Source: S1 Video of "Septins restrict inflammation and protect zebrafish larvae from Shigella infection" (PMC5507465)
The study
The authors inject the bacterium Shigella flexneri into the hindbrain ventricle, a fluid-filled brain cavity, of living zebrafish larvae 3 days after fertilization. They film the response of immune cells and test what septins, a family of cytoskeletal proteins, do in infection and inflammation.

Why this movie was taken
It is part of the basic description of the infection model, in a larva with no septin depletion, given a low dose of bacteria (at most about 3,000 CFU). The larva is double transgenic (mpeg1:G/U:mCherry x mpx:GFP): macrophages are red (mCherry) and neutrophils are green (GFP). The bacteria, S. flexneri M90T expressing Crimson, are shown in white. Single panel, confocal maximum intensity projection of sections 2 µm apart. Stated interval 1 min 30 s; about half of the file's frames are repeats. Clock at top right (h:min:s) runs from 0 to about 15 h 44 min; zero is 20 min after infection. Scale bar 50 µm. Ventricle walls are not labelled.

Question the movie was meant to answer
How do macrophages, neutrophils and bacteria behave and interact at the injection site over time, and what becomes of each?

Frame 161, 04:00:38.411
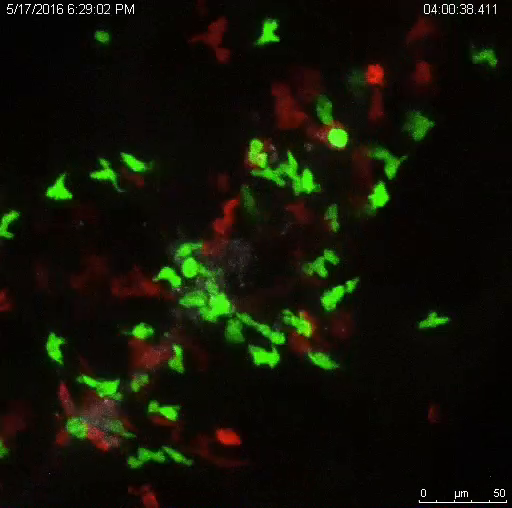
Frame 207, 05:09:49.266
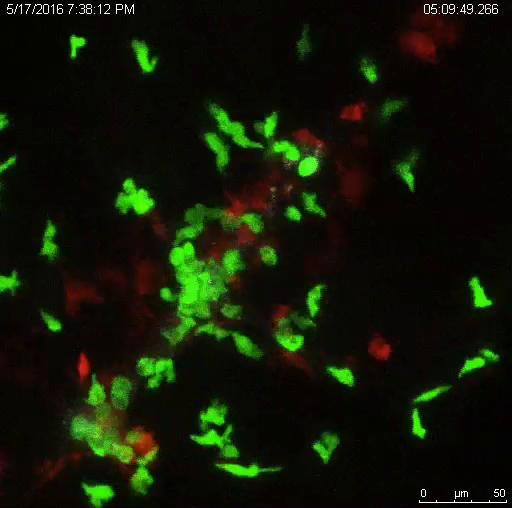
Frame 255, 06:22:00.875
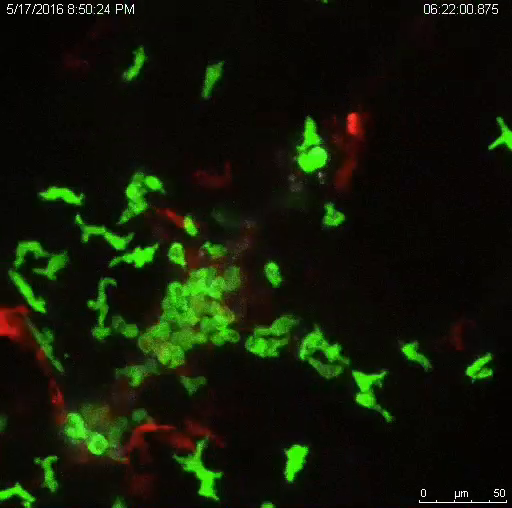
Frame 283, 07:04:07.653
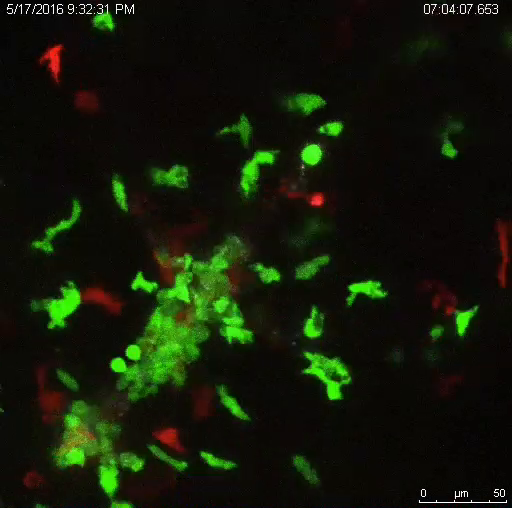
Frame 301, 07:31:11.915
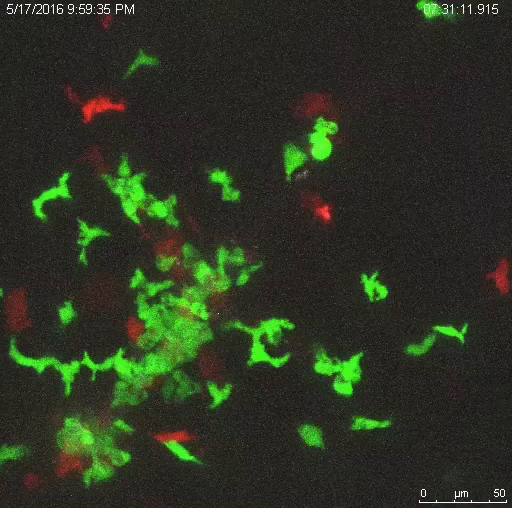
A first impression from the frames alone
A neutrophil stays a smooth, non-crawling sphere for about seven hours, then loses its GFP within minutes and leaves a ghost in place. Seen: the cell is round, bright and not crawling at every sampled time from about 4 h to 11 h, while motile neutrophils and macrophages repeatedly touch it. Its edge blisters at about 11 h 08, and by 11 h 14 only a dim, speckled outline remains. Known: fast loss of a soluble reporter usually means the membrane has opened, whereas apoptotic neutrophils usually shrink or fragment and are engulfed. Inference: this is a two-phase death, with long arrest while the membrane stays sealed, then lysis. The intact cell apparently escaped efferocytosis. It may be an intracellular Shigella block on motility and apoptosis, a necroptosis-like swollen state, or a failed engulfment. Continuity before 3 h 42 is less certain.

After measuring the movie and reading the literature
A neutrophil stays balled up, then suddenly bursts
In one living fish larva infected with Shigella, one immune cell stayed a smooth ball for at least six and a half hours while its neighbours kept crawling, then lost most of its fluorescent contents within about ten minutes and left a faint residue; two similar sudden losses were seen in a heavily infected larva.

What cannot be tested comes first: this movie has no dye for membrane, caspase or DNA, no z-stacks and no mutant control. Whether the membrane was sealed before the end, which death programme ran and whether bacteria caused it are open.

The event itself is real. Near the upper bacterial deposit one green neutrophil is a smooth ball in 130 of 130 sampled frames over about 6.5 h. It probably rounded up near 3 h against a bacteria-laden macrophage, but a crowded clump before 3 h 42 leaves that link inferred. Neighbours keep crawling. From frame 321 its own shifts are mostly tissue drift: the bacterial puncta beside it move with it (correlation 0.95 and 0.92).

The ball carries far more bacterial-colour signal than other saturated neutrophils, 37-40 against 7-9, and this falls to control level by the end, while nearby puncta do not fade. It therefore probably took up bacteria or debris, though a projection cannot prove it. Its outline grows about 17% from the first baseline, mostly in the last three hours; clipped green weakens this. At 11 h 08 a blister appears on one side and faint green spills out; green falls from 236 to 75 in 6 min and to 40 by 11 h 20, with a steady background and a dim residue in place. Rupture is the simplest account.

The wider count limits the claim. Of seven long round tracks in six movies, three end in sudden loss: this one and two in the high-dose movie, followed for 5.2 and 2.3 h. Neither of those two swelled, no ghost was resolved, and in one the bacterial colour rose before the loss. Swelling and fading bacteria are thus features of one cell in three. Round cells in S7 and S8 stayed intact while followed; S2 and S6 gave none.

Escape from clearance is also weakly supported: macrophage red touches the ball early and in the last hour, with almost none between. No engulfment is seen, and none is ruled out.

The source paper already reports neutrophils dying with engulfed Shigella at high dose; its S1D panel shows this larva before and after the event without comment. Other work reports bursting infected macrophages, necrosis of infected neutrophils, and no neutrophil death within 4 h of Shigella alone.

Verdict: a known kind of death, caught with unusual timing. New are the hours-long arrest and its sudden end, in three cells from two larvae, one of them in a low-dose infection.

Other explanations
(1) Engulfed or digested by the adjacent macrophage at 11 h, about 12%. For: red touches 10-11% of the ring. Against: outward spill, red stays beside it, no green-filled red cell follows. (2) Held inside a macrophage throughout, about 5%. For: red rim at frames 121-139 and 155-185. Against: median red ring 0 at 185-365. (3) NET-type release, about 10%, as a subtype of lysis; no DNA label, and the cell is not a swarm centre. (4) Successive cells: under 3% from frame 185 (130 of 130), up to about 20% for the earlier link across 141-149. (5) Focus, bleaching, display or cell departure: under 3%. (6) Classical apoptosis with late secondary rupture: about 10%; the cell did not shrink or fragment, but no caspase reporter exists, so this is not excluded.

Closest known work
Nearest: PMC5507465 (source, opened): neutrophils that engulfed Shigella die at high dose. Same: the S3 cells belong to that report. Left as new: arrest-to-rupture timing of single cells, and 1 cell in a low-dose larva. PMC5976802 (opened by keyword): Shigella-laden neutrophils die in virus co-infected larvae; none in Shigella-only larvae from 30 min to 4 h; an 11 h death would be missed. PMC6980646 (opened by keyword): states that S. flexneri-infected neutrophils die by necrosis; necrosis shown by EM for S. sonnei; static. PMC3764221 (opened by keyword): infected macrophages progressively round up and burst, EM of ruptured leukocyte; differs: the tracked cells are macrophages. PMC8298094 (opened by keyword): rounded, non-motile, dye-excluding, caspase-negative pioneer neutrophils; sterile wound, swarm starts in about 36 min. PMC12830592 (opened by keyword): neutrophil death pathways in Salmonella infection; no matching single-cell sequence in passages read. PMC13610484 (search opening only): lytic death of human neutrophils with Coxiella in vitro.

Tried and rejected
Shutter, focus or display cause: rejected. Succession of cells after frame 185: rejected (130 of 130). Bleaching as the cause of the Crimson fall: disfavoured (nearby puncta 37 -> 41). GFP bleed-through into blue: disfavoured (blue falls while green stays saturated; other bright spheres 1-9), not excluded because green is clipped. Self-propelled movement in place of drift: rejected for frames 321-443 only. Swelling as a general feature: rejected (1 of 3). Sudden loss as the usual end of round cells: not supported (3 of 7).

